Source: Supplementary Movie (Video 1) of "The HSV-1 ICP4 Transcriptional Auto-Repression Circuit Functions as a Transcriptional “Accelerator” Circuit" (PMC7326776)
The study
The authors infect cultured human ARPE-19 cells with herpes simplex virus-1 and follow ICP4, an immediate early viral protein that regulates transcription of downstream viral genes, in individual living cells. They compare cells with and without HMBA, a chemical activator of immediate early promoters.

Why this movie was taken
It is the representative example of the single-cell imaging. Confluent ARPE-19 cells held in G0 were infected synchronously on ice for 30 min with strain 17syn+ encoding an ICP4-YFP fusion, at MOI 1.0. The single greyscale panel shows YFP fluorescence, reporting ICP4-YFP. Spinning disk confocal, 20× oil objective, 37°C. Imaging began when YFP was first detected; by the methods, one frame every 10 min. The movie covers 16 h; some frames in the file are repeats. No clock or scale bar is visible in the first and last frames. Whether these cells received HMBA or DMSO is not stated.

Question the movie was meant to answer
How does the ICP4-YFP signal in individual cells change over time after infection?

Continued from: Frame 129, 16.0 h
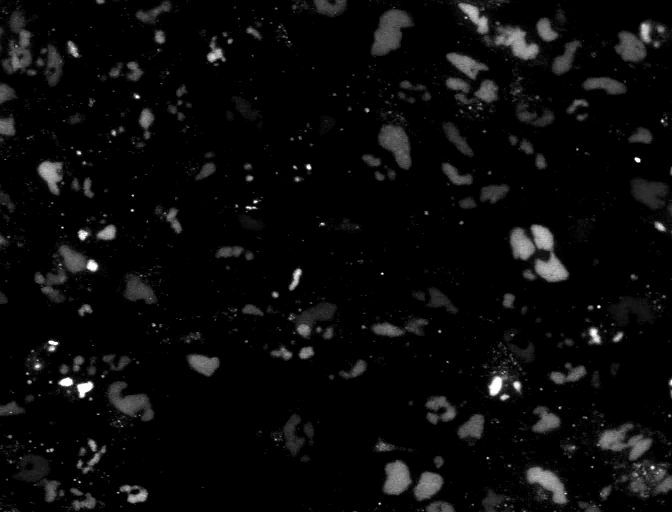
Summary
HSV-1 genomes that become active make ICP4, which binds viral DNA and regulates later viral genes. The frames before 0.0 h, nearly dark at first, show three nuclei gaining puncta and diffuse ICP4-YFP, then condensing most of it into one focus at the nuclear edge. These are the compact bodies of 0.0 h, probably viral replication compartments. The lowest nucleus repeated the sequence between about 1.5 and 3.3 h, probably because replicated DNA captured free ICP4. Older compartments then widened and dimmed until about 8 h and changed little afterwards. The bright pair built many foci by 6.2 h, condensed them by 8.2 h and merged them around dark centres, probably nucleoli, by 11.3 h; the right nucleus's ring reopened into two lobes by 13.8 h. New cells lit up throughout, faster after 5 h. Some nuclei visible from the start stalled until 12 to 14 h. The speckled cell below the pair first fused two foci at 12.5 h and held a large smooth oval from 15.6 h, with a growing haze outside its nucleus, probably cytoplasmic ICP4.

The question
The movie answers it largely. In individual cells ICP4-YFP appears as puncta, with or without a diffuse pool, gathers into a few bright foci, and then spreads through broader, dimmer, often merging compartments (compare 0.0, 6.2, 11.3 and 16.0 h). It does not keep rising: signal summed over a mature compartment climbs for some hours and then levels off, from about 3 h in the body left of the lowest nucleus and from about 8 h in the lowest nucleus itself, and holds to 16.0 h within about 15%. Such stability leaves little room for strong bleaching. Across the field, signal rises about 22-fold, and compartment-sized bodies go from 6 to 118, while their typical brightness hardly changes after 10 h; the late rise therefore comes mainly from newly recruited cells. Peak values saturate early, focus is uncontrolled, and label times are approximate because the count starts after the first signal. With HMBA status unknown and no comparison, the movie says nothing about the drug.

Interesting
First, abundant ICP4 did not predict fast conversion. Speckled nuclei stalled for hours, while dim, late cells formed compartments sooner. In transfected cells more ICP4 gives larger condensates (PMC8123221), so something else is probably limiting here, such as replication proteins or host state. I am confident of the pattern, not the cause. Co-imaging ICP8 and viral DNA, with a polymerase inhibitor, would test whether replication drives the switch.

Second, many late foci arose beside infected cells, often with little diffuse signal. This suggests local spread of progeny virus, as in plaques, where ICP4 foci gather on one side of newly infected nuclei (PMC3280513). My confidence is moderate, since late activation of the inoculum and growing crowding also fit, and one late nucleus filled diffusely from 7.3 h before it formed foci. Mixed differently tagged viruses, or a spread-defective mutant, would help.

Third, one focus often outgrew the others as they faded, whereas the bright pair kept several domains that merged and partly separated again. Compartments usually start from single genomes (PMC6546242) and can coalesce like liquid droplets (PMC8123221), so competition for ICP4 and simple merging are both possible. My confidence is low. Labelled genomes, faster three-dimensional imaging and photobleaching recovery could separate these.

